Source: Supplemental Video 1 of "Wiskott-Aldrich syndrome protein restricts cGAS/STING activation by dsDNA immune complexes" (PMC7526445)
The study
The authors compare dendritic cells from wild-type and WASp-knockout mice. WASp is a regulator of the actin cytoskeleton in blood-derived cells. They ask how its absence affects the handling of ingested material and innate immune responses to self-DNA bound by antibodies.

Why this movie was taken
It is the wild-type half of a pair; Supplemental Video 2 shows knockout cells. Bone marrow-derived dendritic cells, left to adhere to a glass-bottom dish, were pulsed for 5 s with wheat germ agglutinin labelled with Alexa Fluor 647 (WGA-AF647), washed twice and filmed live. WGA is the only marker, used here to follow endocytosis; it is displayed in cyan, a display colour. Single-panel epifluorescence, 60× objective. Recording began about 1 min after the pulse, one frame every 15 s for 40 min; the printed clock (min:s) runs from 00:00 to 40:00. No scale bar is given.

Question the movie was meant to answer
Where is the WGA label in wild-type dendritic cells over time, and how do any labelled vesicles look and move?

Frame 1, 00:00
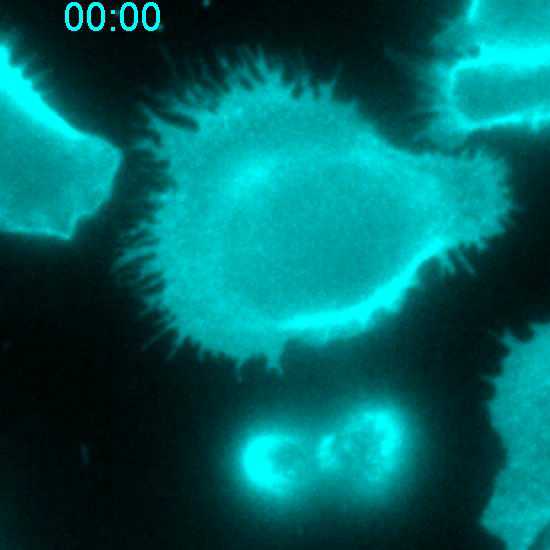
The dendritic cells still carry nearly all their WGA on the plasma membrane, about a minute after the pulse. WGA is a lectin that binds sialic acid and N-acetylglucosamine on surface glycoproteins and glycolipids, so 5 s of exposure tags whatever glycocalyx is outside at that moment. Dendritic cells constantly sample their surroundings: they normally internalise membrane and fluid through clathrin-coated pits, other small carriers and macropinosomes, then recycle it or pass it through endosomes toward lysosomes. Branched actin, which WASp promotes by activating Arp2/3, helps shape membrane and move some of these compartments. This wild-type movie sets the baseline for how fast label enters and where its vesicles go.

The central cell is well spread, and WGA outlines its thin lamella and many fine, filopodia-like projections or retraction fibres. Its smooth signal, with no clear vesicles, fits label on the upper and lower membranes. The intense band along one flank is probably ruffled or steep membrane, whose layers add up in epifluorescence, rather than an internal store. Two small, rounded, brighter bodies nearby are probably poorly attached or dying cells; they are out of focus, so their patchy label cannot be read as endocytosis.

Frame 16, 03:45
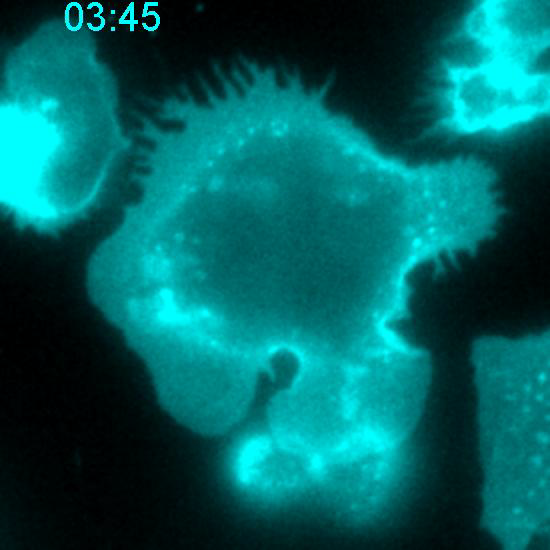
The dendritic cells have begun internalising WGA-tagged membrane. The first faint vesicles show by about 00:45–01:00, in a neighbour as well as the central cell. They multiply by 03:45, lining the edge of the central cell's thicker body and scattering through its side lobe. They are probably early endosomes. A ring-like group near the upper margin could be a macropinosome with label on its limiting membrane, but a few crowded vesicles would look the same. The dimmer cell centre fits removal of surface label, though bleaching and spreading could contribute.

The cell also repolarises: from about 02:00 its spiky lower margin gives way to broad, smooth lamellipodia, which advance on both sides of a notch to reach the rounded bodies, probably driven by Arp2/3-branched actin. Two neighbours push out smooth lamellae in the same minutes, so the response is not confined to one cell. The bright flank band disperses as that edge unfolds, supporting folded membrane. On the opposite side, a bright patch over the upper body peaks near 01:00 and fades. Another forms farther down that flank, shifts toward the lower margin and breaks into clumps and puncta, perhaps ruffling that passes along the flank and may feed macropinocytosis, though folded surface membrane remains possible.

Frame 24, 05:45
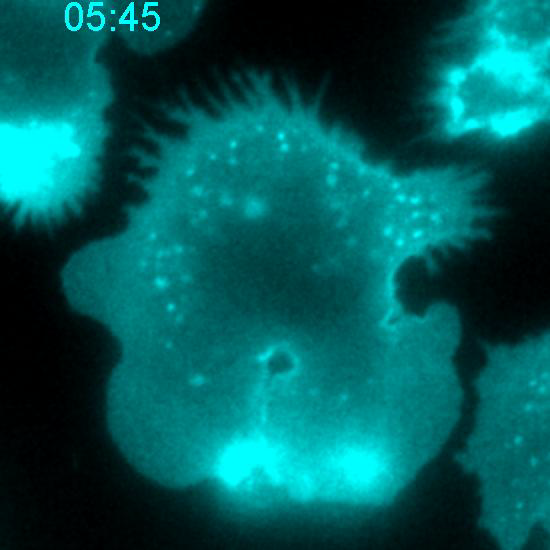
The dendritic cell is loading internalised WGA into more numerous, brighter vesicles. In the upper body clear vesicles increase over these 2 min and stand out more sharply, and the side lobe gains several too, so uptake is still outpacing any merging. Those behind the upper margin now sit deeper in the cytoplasm, and a larger, hazy compartment brightens below them, consistent with early endosomes moving inward and fusing, though vesicles rising into focus could add to this. The ring-like group at the upper margin resolves into separate puncta by 04:30, so it was probably neighbouring vesicles rather than one macropinosome. The flank patch disperses by about 04:30, leaving only a few puncta, so most of it was probably folded surface membrane that flattened as the cell spread, with perhaps a minority taken in.

The two lamellipodia meet between 04:00 and 04:30, closing the notch into a round, WGA-rimmed hole. This is a gap through the cell, not a vesicle. The bright seam below it is probably the lobes' apposed or overlapping edges; its fading by 05:45 could mean flattening or self-fusion. The front continues past the rounded bodies, probably over or under them; engulfment cannot be judged. Meanwhile the upper margin and side lobe draw back, leaving longer retraction fibres, so the cell now has a clearer front and rear.

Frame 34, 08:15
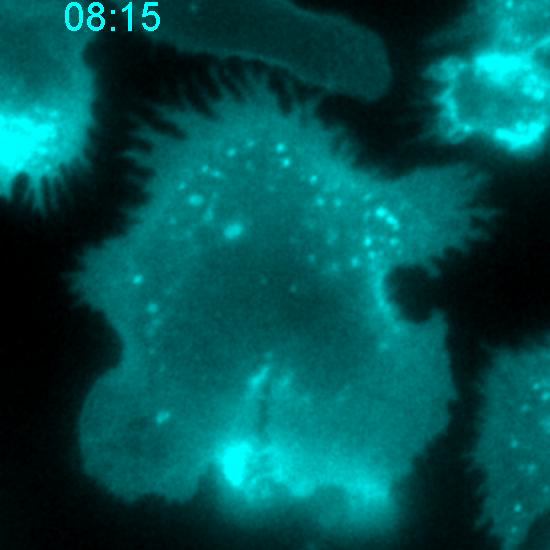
The dendritic cell is still gathering WGA into compact endosomes. In the side lobe they move back to its base, leaving the outer lobe nearly clear, while a larger compartment in the upper body drifts inward and brightens, consistent with endosome fusion. The flank group thins to a few puncta, through fusion, recycling or loss of focus. Inward motion is not universal: one vesicle moves outward with the advancing left lamella, so cytoplasmic flow probably carries some of them. Vesicles still sit in an arc around the dim centre rather than in one perinuclear cluster.

The seam opens into a narrow dark cleft from about 06:15, and the round hole collapses by 08:15. This argues against complete self-fusion; the lobes probably pressed together and partly separated. The left bulge turns spiky and the front edge ragged, so protrusion is stalling there while the lower-left lamella widens. A neighbour's smooth, dim lamellipodium sweeps along the upper margin, touching the retraction fibres from about 06:15–06:45, without visible transfer of label.

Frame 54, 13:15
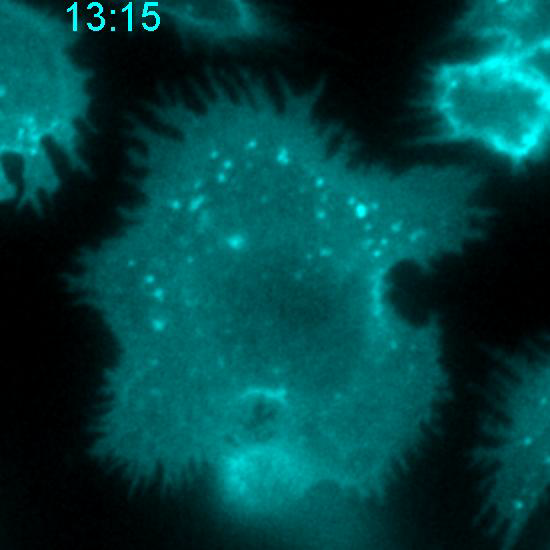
The dendritic cell's WGA endosomes have largely settled into place, while its edge stops advancing. The vesicles keep much the same arc around the dim centre, shifting only short distances, and no perinuclear cluster has formed. In the side lobe the tight group resolves by about 10:00 into one dominant bright endosome with smaller ones around it, probably through fusion. The vesicle that rode out with the lower-left lamella fades by 13:15, through recycling, dispersal or loss of focus.

That lamella, smooth until about 10:00, becomes spiky from 10:45, so most of the margin now bears projections or retraction fibres. Branched-actin protrusion has probably subsided, and the front–rear polarity with it. The cleft widens into a rounded, dim area under a WGA-rich arc, again arguing against complete self-fusion.

The left neighbour's intense mass disperses into puncta as its edge pulls into fibres, so folded membrane probably flattened there too, exposing endosomes. The upper neighbour's lamellipodium withdraws by 10:45, so that contact was transient.

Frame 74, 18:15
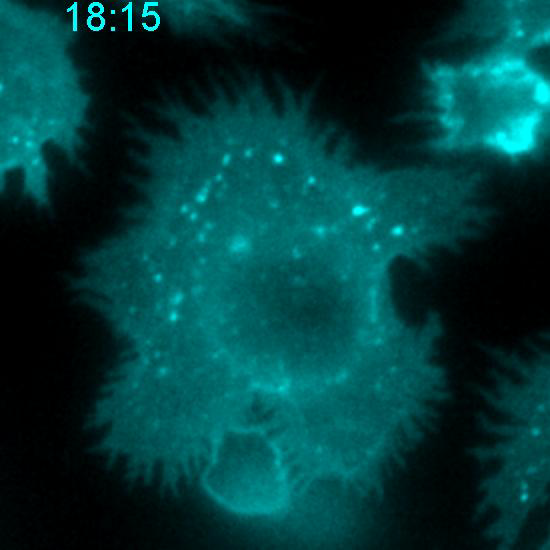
One of the rounded bodies at the lower margin is probably flattening onto the glass beside the dendritic cell. A small WGA-rimmed outline appears near its position around 15:00–15:45, enlarges through 17:30 and by 18:15 projects beyond the dendritic cell's margin, so it is not an internalised macropinosome. The dendritic cell's edge draws back around it, leaving fine fibres. If this is spreading, that body is viable, weakening my "dying cell" reading, but its smooth contour could also be a slowly swelling bleb. The dim gap above it breaks into dark streaks between membrane strands and shrinks.

Endocytic sorting continues slowly. Side-lobe label is now concentrated mainly in two bright endosomes, probably through fusion, while the left-hand vesicles shift slightly inward. Small puncta now trace the lower border of the dim centre, probably the nuclear region, suggesting some label is reaching perinuclear compartments, although no single cluster forms. The large central compartment turns diffuse, perhaps moving out of focus. The margin stays spiky and largely stationary.

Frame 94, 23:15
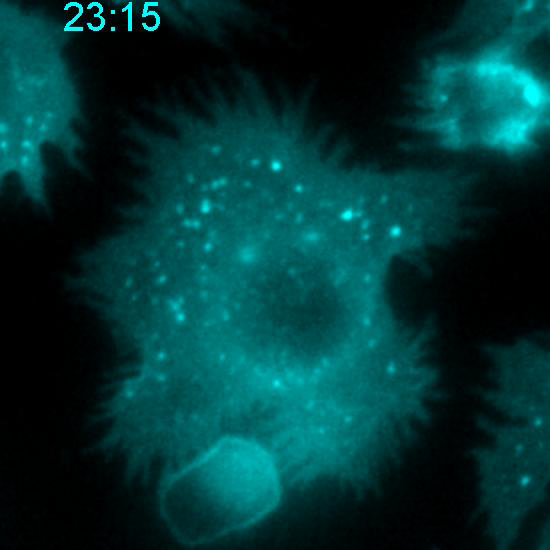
The left-hand small body at the lower margin behaves like a living cell, so my "dying" reading was probably wrong for it, and the bleb alternative is now weak. Its WGA-rimmed edge extends leftward from 19:00 to 20:45. By 21:30 a thin, dim lamella lies ahead of a thick, bright body, a polarised shape, though it hardly travels. The second body does something different. From about 18:30 a curved edge, probably its thin sheet, crosses the dendritic cell's lower-right lobe. At 21:45–22:00 that edge breaks up and a blurred, rounded body appears just outside the margin; one frame later its glow lies over the lobe, veiling the dim gap. So abrupt a shift is unlike crawling: the body has probably let go and swings above the focal plane on a remaining attachment. Nothing shows it being engulfed.

The dendritic cell's endosomes creep inward, most of those that can be followed drifting toward the nuclear region by only a few percent of the cell's radius. The two bright side-lobe endosomes persist with little movement, and the streak beside the right flank resolves into puncta. Diffuse label around the nuclear region, about equal to the outer lamella at 18:15, is now about 1.3 times as bright. Label is therefore gathering around the nucleus, probably in many small compartments, although thickening of the cell body could contribute and no single cluster forms.

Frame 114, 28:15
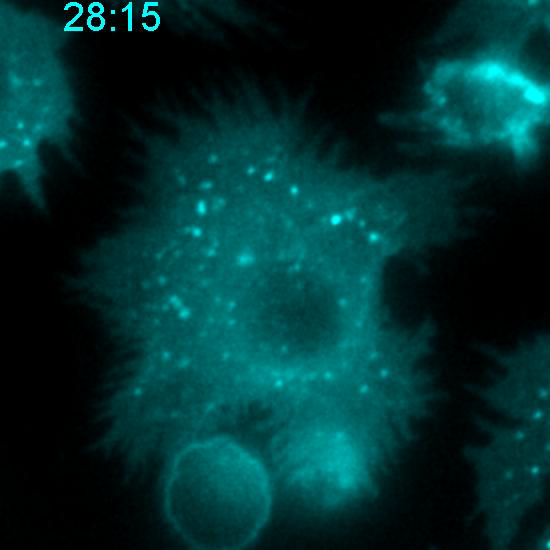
The dendritic cell is slowly drawing its WGA endosomes inward. Both bright side-lobe endosomes shift toward the cell body from about 24:00, the outer one further, and several vesicles behind the upper margin move the same way. Because neighbouring vesicles move together over minutes, slow cytoplasmic flow probably carries many of them, though dynein transport on microtubules could contribute. Diffuse label near the nuclear region keeps rising relative to the outer lamella, to about 1.5 times, so the inward shift involves more than the bright endosomes. Small puncta still border the nuclear region without forming a single cluster.

The left-hand small cell loses its polarised shape: its thin lamella and thick body even out into a rounded, WGA-rimmed disc by about 26:30. Its polarity was therefore temporary.

The second small body's glow leaves the lower-right lobe and shows outside the margin at 23:45 before fading. It returns over the lobe around 25:30 and tightens into a compact, blurred mass near the margin. This fits a body tethered above the focal plane that drifts off and swings back better than a dendritic-cell ruffle, which could not lie outside the margin. The dark-streaked gap shows clearly again once the glow leaves, so the gap itself has persisted.

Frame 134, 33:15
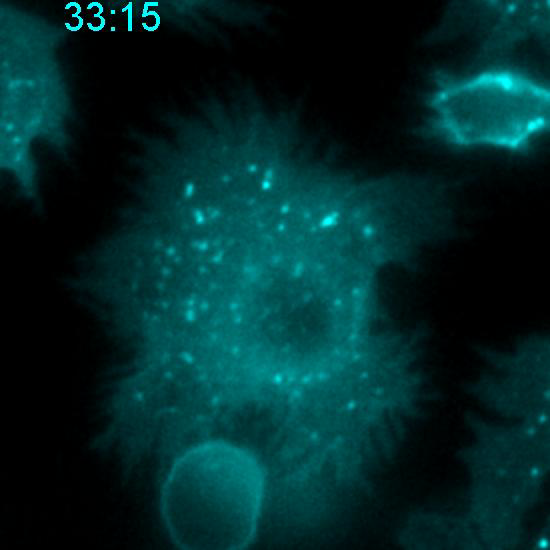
The second small body swings back and forth rather than crawling away. Its blurred, WGA-rich mass lies deep over the dendritic cell, close to the nuclear region, at 28:45, just outside the margin at 29:15 and over the lobe again by 29:45. It fades there by 31:30 and shows outside the margin at 31:45–32:30. Some of these moves cover more than half the width of the neighbouring disc within 15 s, and they reverse, so it is probably a loosely tethered cell displaced by the medium or by its own contractions, above the focal plane. A dendritic-cell ruffle would not appear outside the margin, and the excursions again argue against engulfment. The lobe beneath is thin and streaked with fibres, holding only a few puncta.

Endosomes keep creeping inward: the left-hand pair moves toward the nuclear region, and the inner side-lobe endosome becomes elongated, probably two vesicles docking or fusing, though they may only overlap. Diffuse label near the nuclear region is now nearly twice as bright as in the outer lamella, a real shift in distribution that uniform bleaching would not produce. The row along the nuclear region's lower border persists, with no single cluster.

The upper-right neighbour trades its ragged projections for smooth, concave edges between bright corners, probably actomyosin tension between remaining adhesions. From about 31:15 a faint, smooth lamella advances beside the lower-right neighbour, either its own or that of another weakly labelled cell.

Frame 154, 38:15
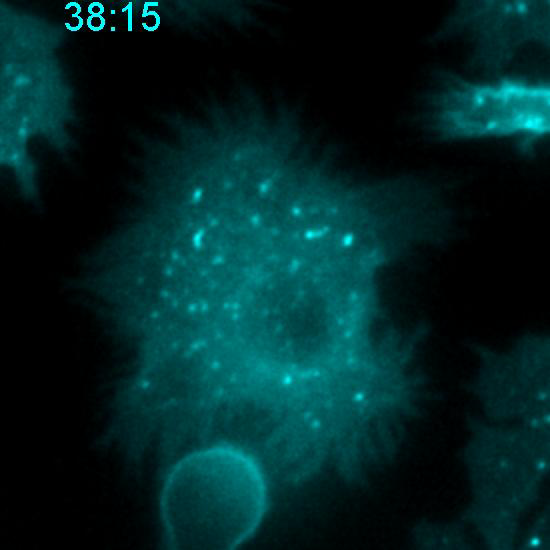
The dendritic cell keeps drawing its WGA endosomes inward, and several become elongated. Both bright side-lobe endosomes shift toward the cell body, and vesicles behind the upper margin move the same way while the spiky margin barely changes, so internal cortical flow or dynein transport is more likely than whole-edge retraction. Diffuse label near the nuclear region is now about twice as bright as in the outer lamella. The small disc's WGA rim stays about as bright throughout, so bleaching alone is unlikely to explain the dimming periphery. The inner side-lobe endosome rounds up by 35:00, turns two-lobed by about 35:45, then stretches into a bright head with a thin tail by 37:45. This could be tubulation for recycling, as early endosomes do in other cells before they mature [PMC3091875], or vesicles still docked, so fusion remains unproven. Bright endosomes stay dispersed around the nuclear region.

The second small body keeps swinging: it sits outside the margin at 34:00 and over the lower-right lobe at 34:15, a large move in 15 s. A weak glow returns over the lobe near 36:30 and fades by 37:30.

The upper-right neighbour narrows into a band, its end drawn into fibres, probably as contraction overcomes lateral adhesions.

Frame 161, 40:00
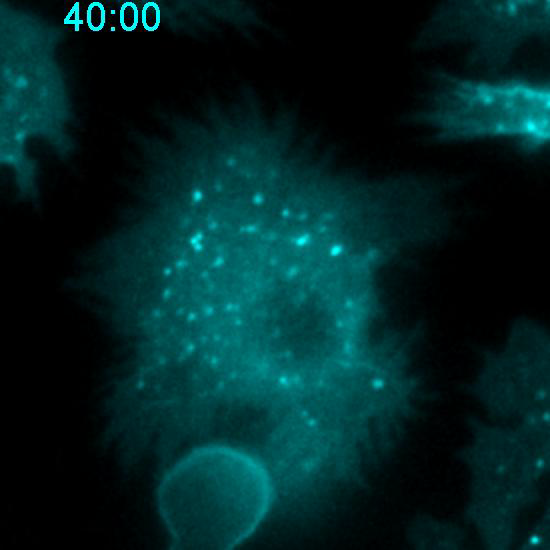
The dendritic cell ends the 40 min with WGA in many separate endosomes around the nuclear region, still not gathered into one cluster. The two bright side-lobe endosomes and several upper vesicles keep creeping inward past a nearly fixed spiky margin, again fitting internal flow or dynein transport. One bright vesicle in the lower-right lobe instead moves sideways toward the lobe's outer flank, keeping about the same distance from the nuclear region. Most of that move comes in the last 30 s, much faster than the general creep, as motor-driven runs can be. The weak label still outlining the margin suggests that some WGA remains on, or has returned to, the plasma membrane.

Elongated shapes prove short-lived. The inner side-lobe endosome loses its thin tail and becomes compact, the left-hand one resolves into touching puncta, and a streak beneath the nuclear region shortens and breaks up after 38:45. Transient tubules or briefly docked vesicles would both explain this; scission is unproven. WGA alone cannot tell late endosomes from lysosomes.

A diffuse glow returns over the lower-right lobe from about 38:45 and shifts toward the margin, probably the loosely attached cell again.

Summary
Dendritic cells continually internalise plasma membrane, then recycle it or sort it toward lysosomes. WGA binds surface glycans, so a 5 s pulse tags a cohort of membrane to follow. At 00:00 the label is smooth and almost entirely on the surface. Faint vesicles, probably early endosomes, appear by about 00:45–01:00, multiply by 03:45, and keep increasing and brightening to 05:45. By 08:15–18:15 there are brighter endosomes in an arc around the dim, probably nuclear, region, consistent with fusion. They then creep inward while the periphery dims: label near the nuclear region is about as bright as the outer lamella at 18:15 and about twice as bright by 38:15. At 40:00 the endosomes are still separate, with weak label outlining the margin. Overall dimming fits internalisation but may include bleaching; uniform bleaching would not produce the shift toward the centre, though thickening of the cell body could add to it.

Meanwhile the central cell replaces its spiky lower edge with broad lamellipodia from about 02:00, probably driven by Arp2/3-branched actin. The edge stalls around 08:15 and is spiky nearly all round by 13:15. One small neighbouring cell or cell-like body flattens at its lower margin from about 15:00 and later rounds into a disc. A second swings on and off the lower-right lobe, probably loosely tethered. The movie never shows either engulfed.

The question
In these wild-type cells, WGA moves from the plasma membrane (00:00) into discrete vesicles within minutes (03:45, 08:15). Most are small, compact and separate; a few are larger or briefly elongated. They move slowly and mostly inward, clearly so after about 18:15, though one moves outward with a lamella by 08:15 and one sideways late. At 33:15 and 40:00 they surround the nuclear region without forming one cluster. In fibroblasts given a much longer WGA pulse and chase, the labelled vesicles are also mostly perinuclear [PMC11430300].

The movie answers clearly where label goes and how vesicles look, but only partly how they move: 15 s intervals and a single focal plane miss fast or vertical motion. WGA alone cannot identify compartments. In the companion knockout movie, label ends in larger, merged and sometimes ring-shaped compartments, so the small, separate endosomes are what distinguishes this cell. One main cell per genotype cannot by itself establish WASp's contribution.

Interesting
1. The small body at the lower margin keeps a smooth WGA rim and shows no clear puncta at 18:15, 33:15 or 40:00. A small round cell in the knockout movie does gather internal puncta, from about 13:15. This one could be a weakly endocytic cell, or a bleb or dying cell, despite its brief polarised shape. The lack of visible puncta is fairly certain; its identity is not. Confocal stacks with nuclear, viability and lineage markers would test this.

2. Lamellipodia burst out soon after the pulse, then stall, and two neighbours also protrude by 03:45. Washing or glycan cross-linking by multivalent WGA might trigger them, but spontaneous repolarisation is possible, so confidence is low. Compare mock washes, a monovalent label and a longer pre-pulse baseline, with an actin reporter.

3. From about 24:00, the bright side-lobe endosomes move inward past a nearly fixed margin, while diffuse label also shifts toward the nucleus. This suggests dynein transport or internal actin flow. The movement is clear; the mechanism is uncertain. Faster imaging with actin and microtubule markers, plus dynein inhibition, nocodazole or Arp2/3 inhibition, could separate them.

